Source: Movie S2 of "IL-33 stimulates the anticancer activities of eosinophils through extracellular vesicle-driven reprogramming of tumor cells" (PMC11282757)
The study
The authors culture mouse bone marrow-derived eosinophils with IL-5 (Eo5) or IL-33 (Eo33) and study the extracellular vesicles they release and how these relate to tumour cells.

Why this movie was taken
Eo33 were labelled with Bodipy FL C16, a green fluorescent fatty acid analogue that enters cell lipids, so vesicles these cells make are green. Unlabelled B16.F10 mouse melanoma cells in Matrigel and the labelled Eo33 were loaded in separate side chambers of a microfluidic chip, joined by arrays of microchannels and a central fluidic chamber. Single panel: bright field (grey) overlaid with green fluorescence. The field is probably the B16.F10 chamber, but the region is defined only in a figure not seen here. A companion movie shows Eo5. One frame every 20 min, 68 frames; the printed clock (h:min) runs from 00:20 to 22:40. No scale bar is seen in the frames.

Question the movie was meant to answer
Does green fluorescence in the tumour cells change during culture with labelled Eo33, and if so when and where?

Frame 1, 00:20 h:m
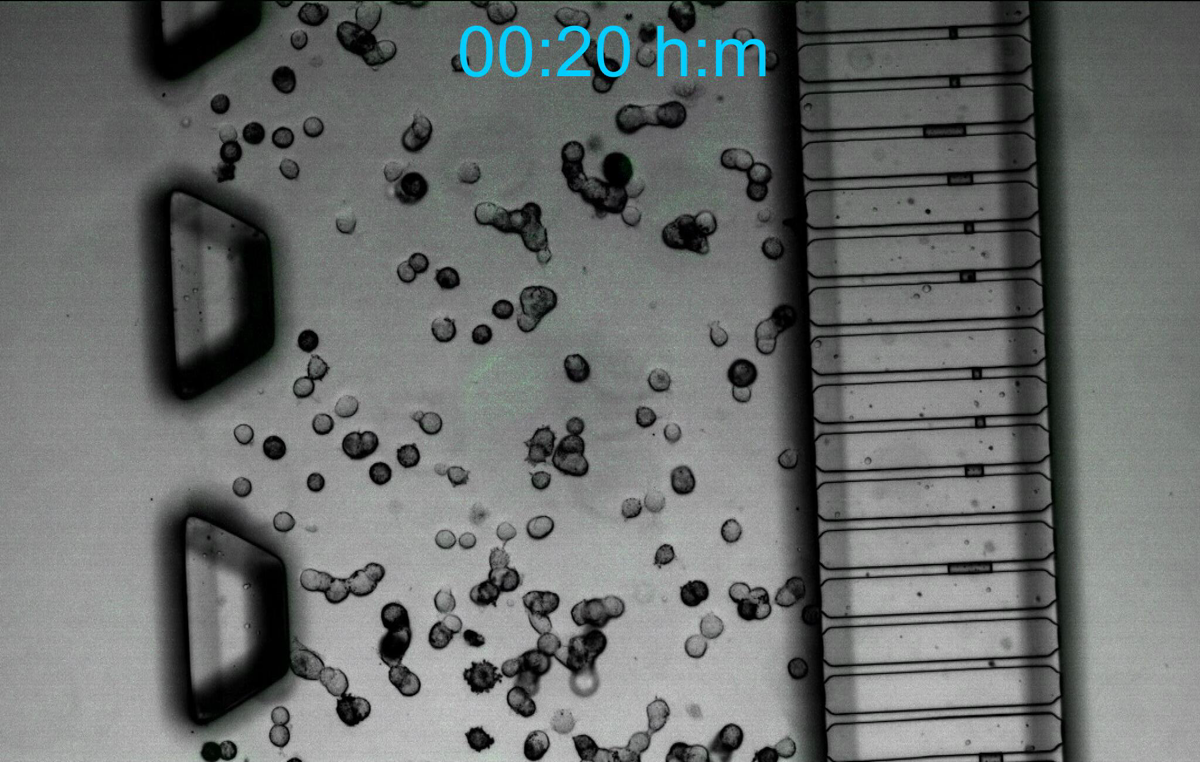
The rounded cells held between the posts and the microchannel array are probably B16.F10 melanoma cells in Matrigel, while the Bodipy-loaded Eo33 sit in another side chamber. Eosinophils take up Bodipy FL C16 and, like natural palmitate, can store it or build it into membrane phospholipids, so vesicles budding from those membranes or released from endosomes should carry the label. Such vesicles could diffuse through the microchannels and gel, then bind tumour cells or be endocytosed. The experiment asks whether the unlabelled tumour cells gain that lipid. Signal alone will not prove vesicle transfer, because free or protein-bound dye, or a migrating eosinophil, could also bring it.

At 00:20 the tumour cells carry no evident Bodipy signal; the faint haze between some of them follows no cell outline and is probably background. Only the compartment beyond the microchannels shows a weak, even signal, possibly the first label in its fluid. Most cells are round, single or in pairs and small clusters, as expected soon after embedding, before they grip the matrix. A few near the lower post look elongated, and several have spiky or knobbly edges, which could be early protrusions or blebs of stressed cells. The darkest may be pigmented, dying or out of focus. No eosinophils are recognisable in the microchannels, so this frame serves as the baseline.

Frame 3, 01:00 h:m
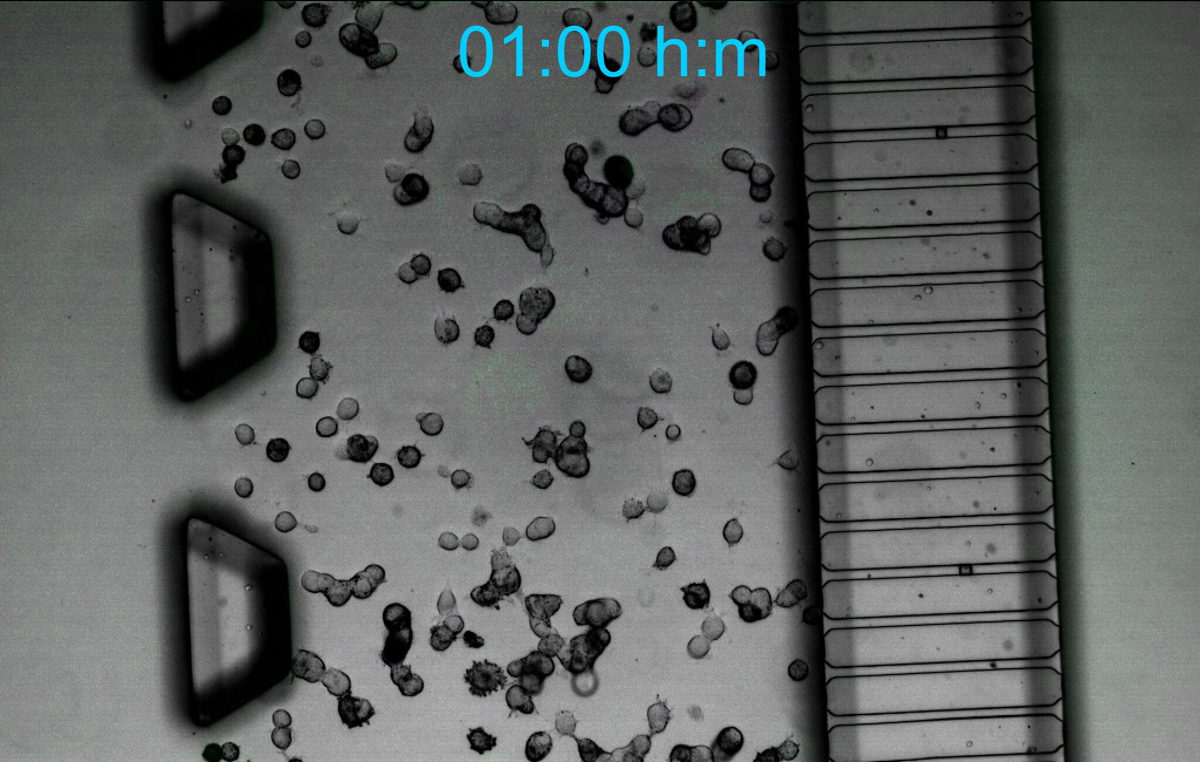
The embedded melanoma cells, presumably B16.F10, are starting to engage the Matrigel. Many cells that were smooth and round now bear short spikes, including several of the dark ones. One cell in the lower cluster has drawn out into a teardrop with a tapering tip, and another, beside the middle post, has pushed out a small fan. These are probably actin-driven protrusions probing laminin and collagen IV through integrins, although stress blebbing could explain the knobblier cells. The cell bodies barely move, so this is attachment and probing rather than migration.

A possible delivery route is also opening: the short dark-ended plugs in the microchannels, probably trapped air, shrink and fall from about a dozen to a few small remnants. Air would block diffusion, so vesicles or free dye could now cross through more channels. The compartment beyond the microchannels still carries its weak signal, slightly stronger than at 00:20, but the gel next to the microchannels has gained none of it.

The tumour cells still show no Bodipy signal. The faint haze stays in place while cells change shape, supporting background rather than uptake; any transfer so far is below detection.

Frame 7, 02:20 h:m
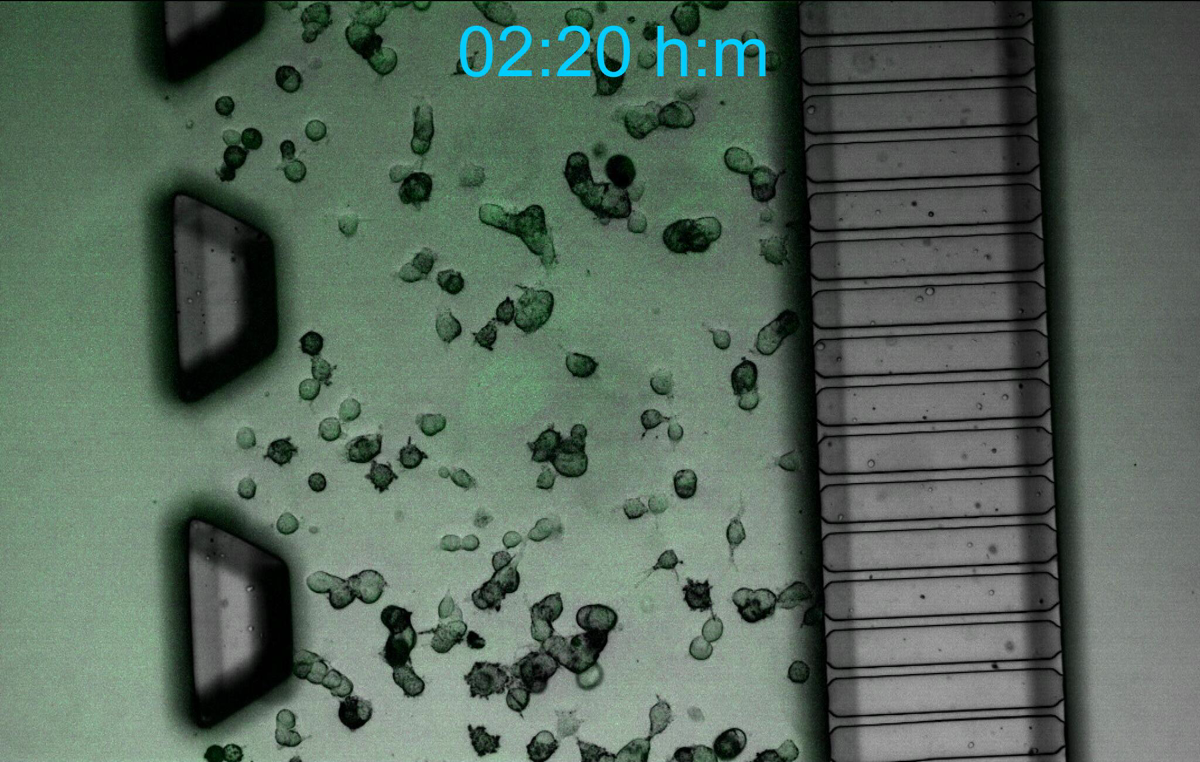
The chamber is now filling with Bodipy-labelled material, and it arrives from the open side beyond the posts. In a related tumour chip from other work, Matrigel sits in lateral chambers fed by their own medium reservoirs, and the central chamber lies across the microchannels (PMC12048997), so this open side is probably a lateral medium channel. Label is there by 01:20, is detectable at the microchannel wall by 01:40 and keeps rising there through 02:20. Post interiors stay much dimmer and the microchannel block dark, so this is probably dye in fluid and gel, not a change in illumination. The last air plugs clear by 01:20, yet the gel beside the microchannels fills last, so little label seems to come that way.

The half-filled level crosses a few hundred micrometres, judged by cell size, in about 40 min. Vesicles of about 200 nm diffuse near 1 square micrometre per second even in water (PMC11526431) and would need many hours, so free or albumin-bound lipid fits better unless flow carried them.

The melanoma cells do not yet take part: at 02:20 most are still darker than the labelled gel, at about four fifths of its signal, as bodies that displace labelled fluid. Meanwhile they keep gripping the matrix: several become tapered or spindle-shaped, and a few near the microchannels extend thin processes.

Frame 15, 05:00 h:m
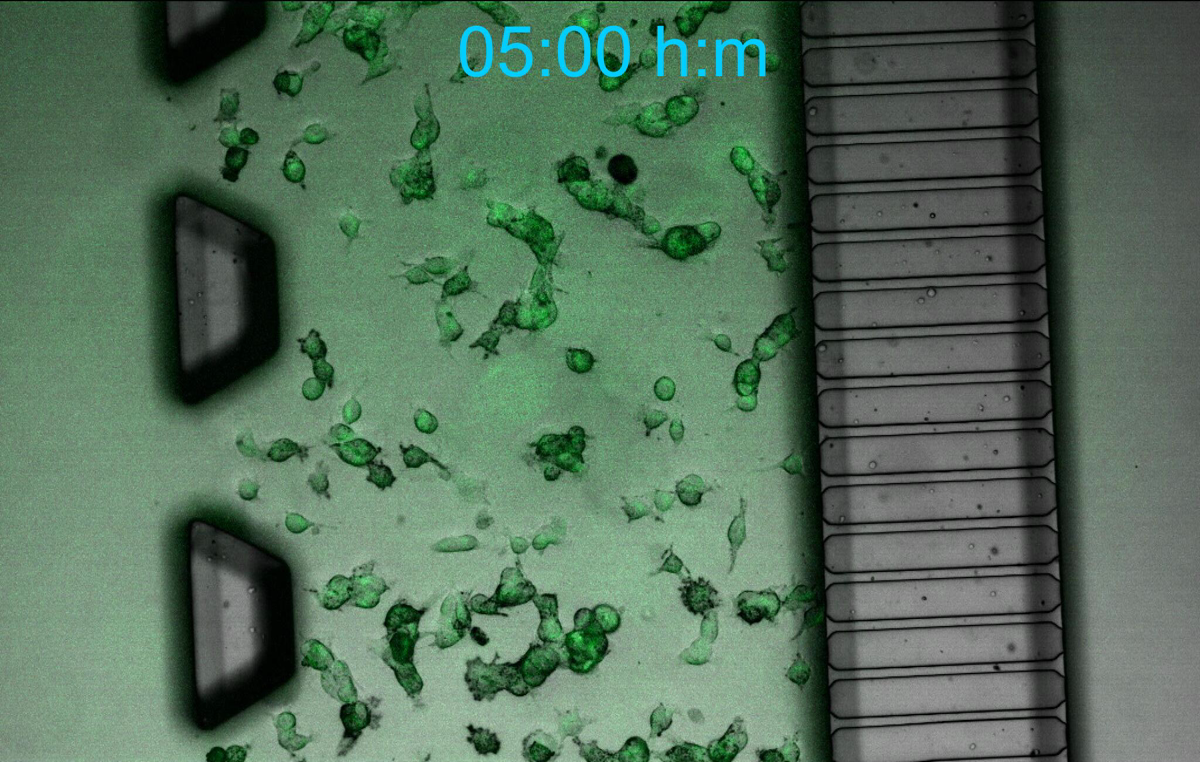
The melanoma cells are now accumulating Bodipy lipid rather than just sitting in labelled gel. Signal rises above the surrounding haze in a few cells by about 03:20, spreads to many more by 04:00, and by 05:00 fills most cell bodies, with bright internal patches in the larger clusters. Cells near the microchannels label as well as those by the posts, so once the label has spread, uptake seems to depend more on the cell than on distance from the source, although stacked cells would also look brighter. The black round body in the upper cluster and one knobbly dark cell stay nearly unlabelled; they may be dead or stressed.

The patches probably reflect endosomes, ER or lipid droplets, too fine to resolve here. Endocytosed vesicles and imported free fatty acid would both fit, and no eosinophil is seen delivering label.

Meanwhile cells elongate, and the lower cluster opens into a curved chain, so labelled cells remain motile.

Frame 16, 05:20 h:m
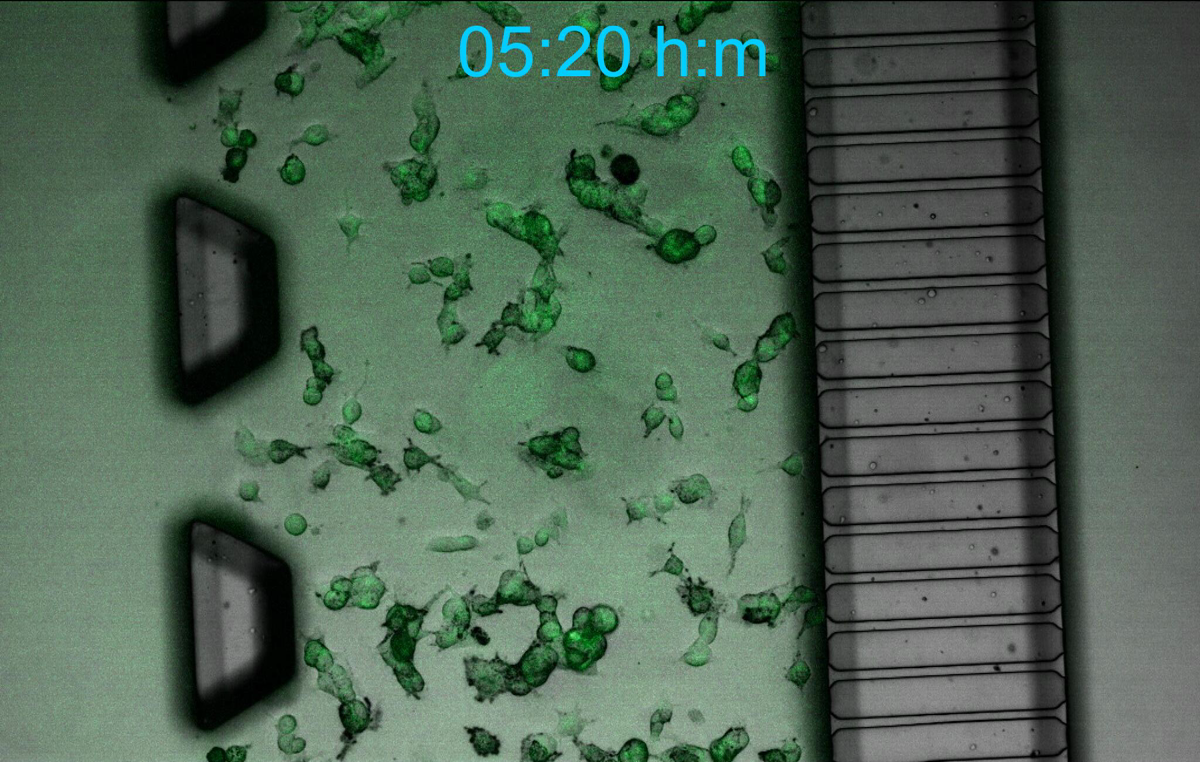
The melanoma cells hold on to their Bodipy lipid while the label around them thins. The haze drops by about a fifth within this one 20 min step in the gel, in the open side beyond the posts and past the microchannels, yet the amount by which the brightest cells exceed the gel stays almost the same. This supports lipid held in or on the cells rather than labelled gel seen through them. So abrupt a fall on all sides looks less like cells consuming the label than dilution or mixing of the fluid. Weaker exposure alone should have dimmed the cells in proportion, although the transmitted light also falls a little. The sharper contrast is therefore not proof of faster uptake.

The labelled cells also behave as living cells. A smooth round cell right of centre is replaced by two touching round ones, both labelled: probably a division sharing the lipid, though a hidden neighbour could have emerged. Nearby, a loose group draws into a chain, and several single cells extend thin processes, consistent with continued matrix probing.

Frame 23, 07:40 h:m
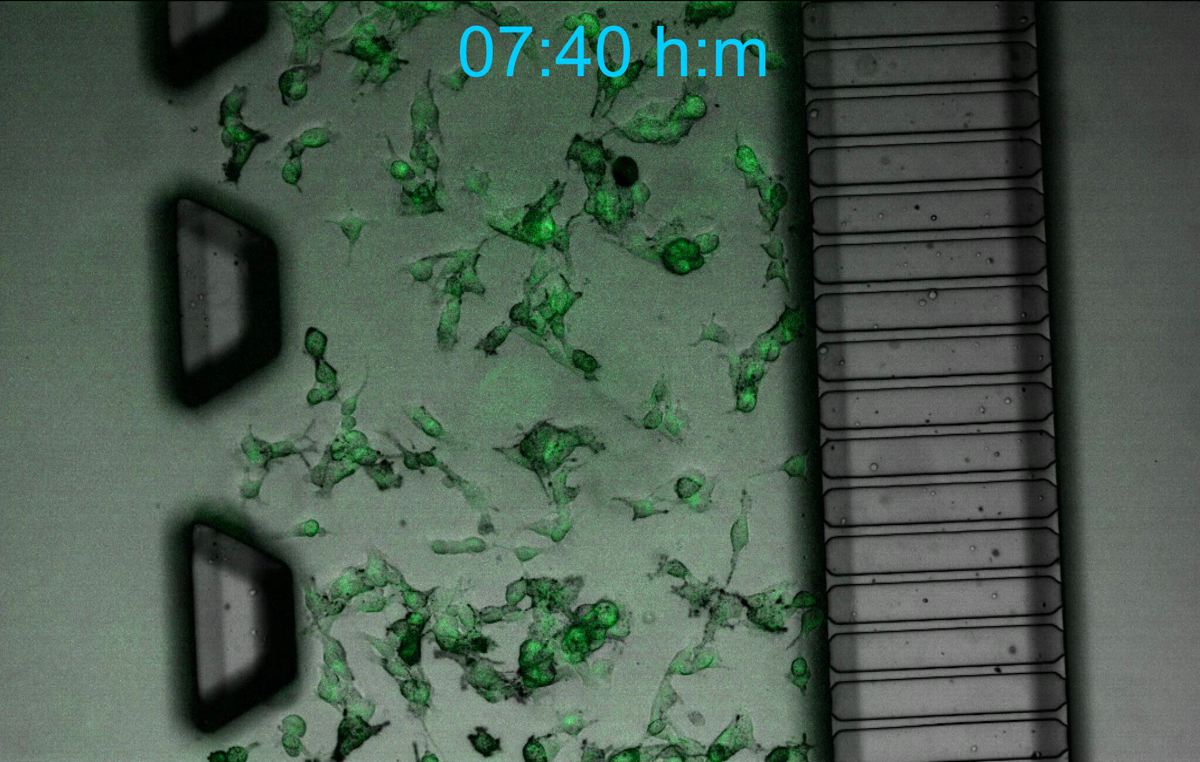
The melanoma cells are spreading and linking into a branching network while still adding some Bodipy lipid. Compact clusters near the lower post flatten into ragged, many-armed sheets, the gap in the curved chain narrows, and groups farther up join through long processes. Actin-driven protrusion on matrix and cell-cell contact probably drive this. Spreading also thins cells, so a paler body need not have lost lipid.

Label in the gel brightens slightly at 05:40, then falls by 07:40 to about three quarters of its 05:20 level. The cells go the other way: their signal above the gel grows by roughly a fifth and levels off around 07:00, with bright internal patches in several. Gain against a falling outside supply means the cells are trapping lipid, probably in membranes, endosomes or droplets, rather than simply equilibrating with the gel. Because the haze rebounded at 05:40, the drop at 05:20 was at least partly a temporary fluctuation.

A labelled cell below the central group rounds by 05:40 and is a touching pair by 06:00, a likely division; the pair then draws toward that group. The black round body stays put and unlabelled, as a dead cell would. No eosinophil is recognisable, so the carrier remains unresolved.

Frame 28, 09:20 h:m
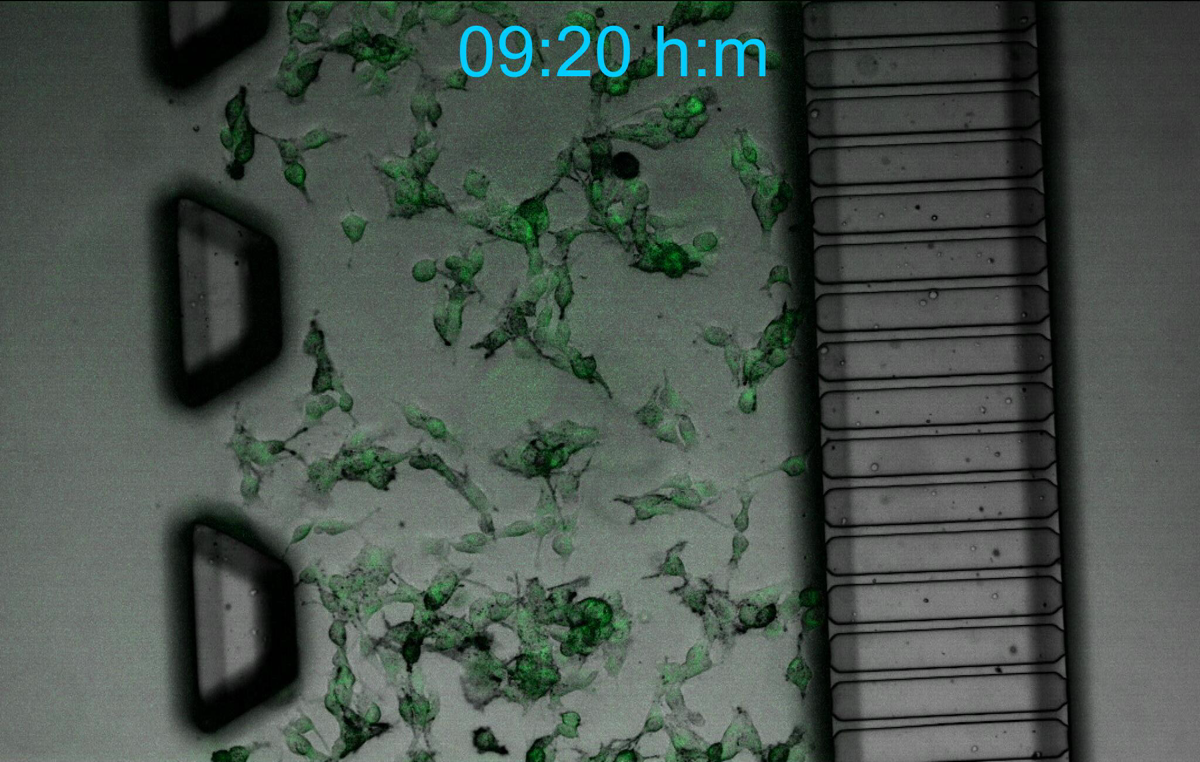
The melanoma cells are turning their loose groups into a connected network, probably by adhering to matrix and neighbours and pulling with actomyosin. Near the black round body, separate groups join by 08:40 into a branched strand, and its far end sends out a longer process by 09:20. A compact round cluster beside that strand flattens into a spindle, and the labelled round cell right of centre spreads beside its neighbour by 09:00.

The cells still carry Bodipy, but most look paler, and bright patches survive mainly in thick, piled-up groups. Gel label halves over this interval while the cells' signal above it falls by about a quarter to a third, so cells now stand out more strongly against their surroundings than at 07:40. Little new label now seems to be arriving. Transmitted light changes by only a few per cent, so the fading is real loss of signal per area. Thinning by spreading probably explains part of it; bleaching, efflux or fatty acid metabolism could add to it, so it does not measure net lipid loss. The black body stays unlabelled, and no eosinophil is recognisable.

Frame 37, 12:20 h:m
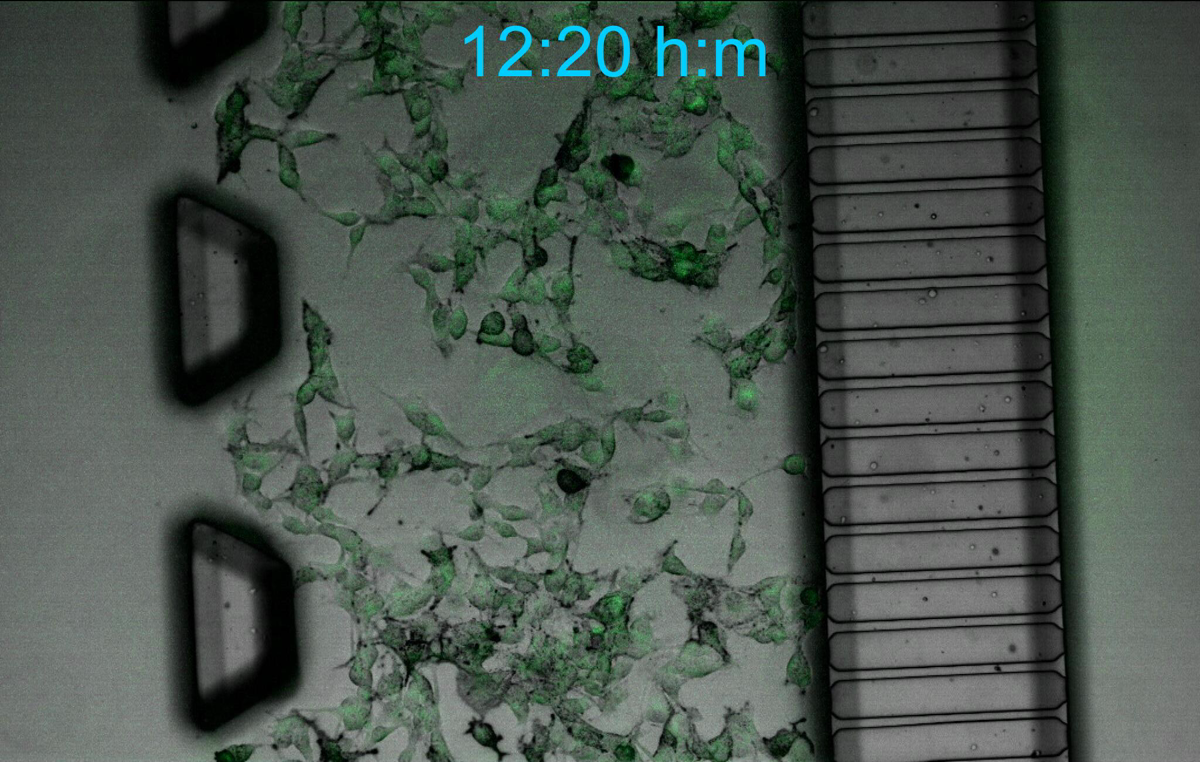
The melanoma cells are merging into a more continuous network, probably through spreading, adhesion to neighbours and some proliferation. The two thick, strongly labelled clusters in the lower group hold their shape at 09:40, then open into a broad sheet by 10:20. Their Bodipy signal becomes spread out and paler as they flatten, which supports redistribution and thinning as part of the earlier fading. Most cells remain labelled, and a bright patch persists in the piled-up group below the black body.

One dark cell in the central group extends a thick process by 11:00, then has become a smooth, round dark body by 12:20; two other rounded dark bodies appear farther up. These cells may be preparing to divide, dying or detaching, and melanin could add to their darkness.

From 11:00, a haze builds beyond the microchannels while the channels stay unlabelled and the tumour cells do not brighten. Label may be collecting in that compartment, but the frames show no new delivery to the cells and no recognisable eosinophil.

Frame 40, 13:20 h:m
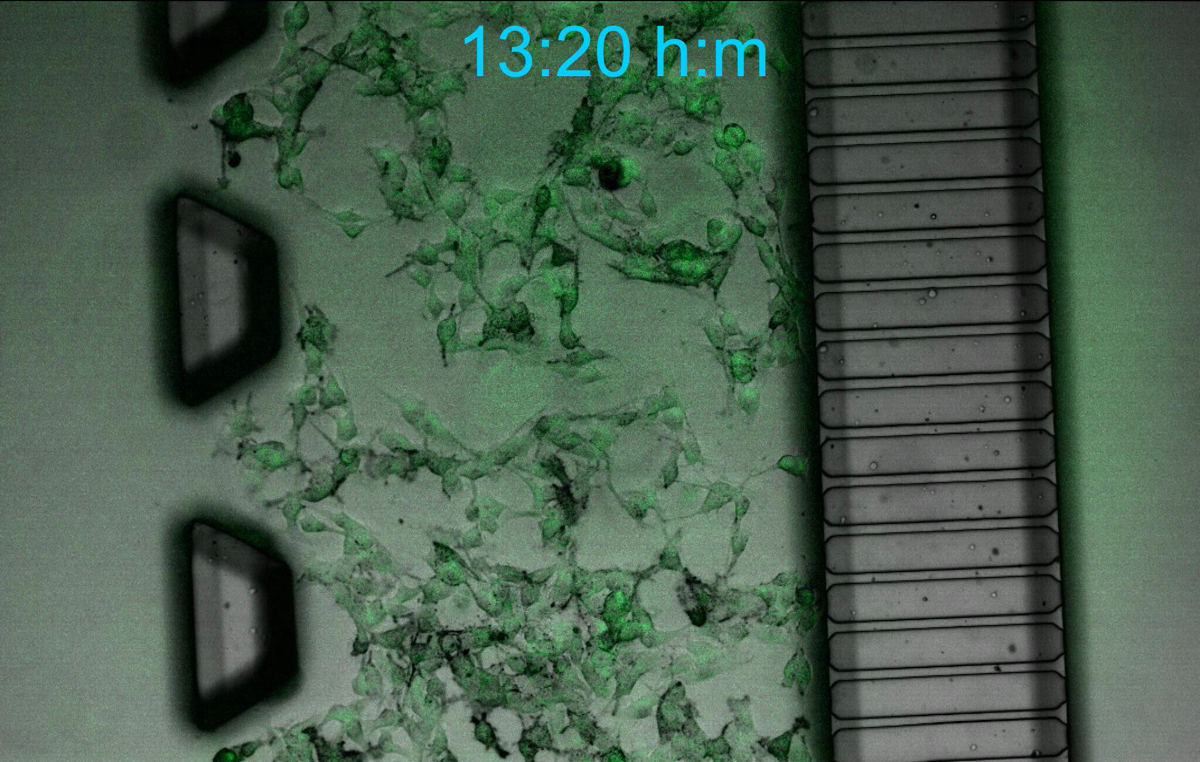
Bodipy label is returning to the fluid around the melanoma cells. Between 12:20 and 13:20 the signal roughly doubles in the gel and more than doubles in the open side beyond the posts, while the compartment beyond the microchannels, already hazy, strengthens too. Gel and open side rise together within 20 min steps, so the frames do not show which side supplies it. Post interiors also brighten in step, so part of the haze is probably scattered light or label outside the focal plane. The cells' own signal above the gel rises only by about a fifth, so most of their brightening is overlying haze and fresh uptake is at most modest.

The rounded dark cells look more mitotic than dying. One below the centre becomes two-lobed at 12:40, then spreads spiky processes by 13:00 and lengthens by 13:20, as a pigmented cell might after dividing. The dark rounded pair above it also flattens. Near the upper post, a single round labelled cell becomes a touching pair by 13:00, probably sharing its lipid between daughters.

The black body in the upper cluster gains a bright edge, from its own uptake or a neighbour pressed against it.

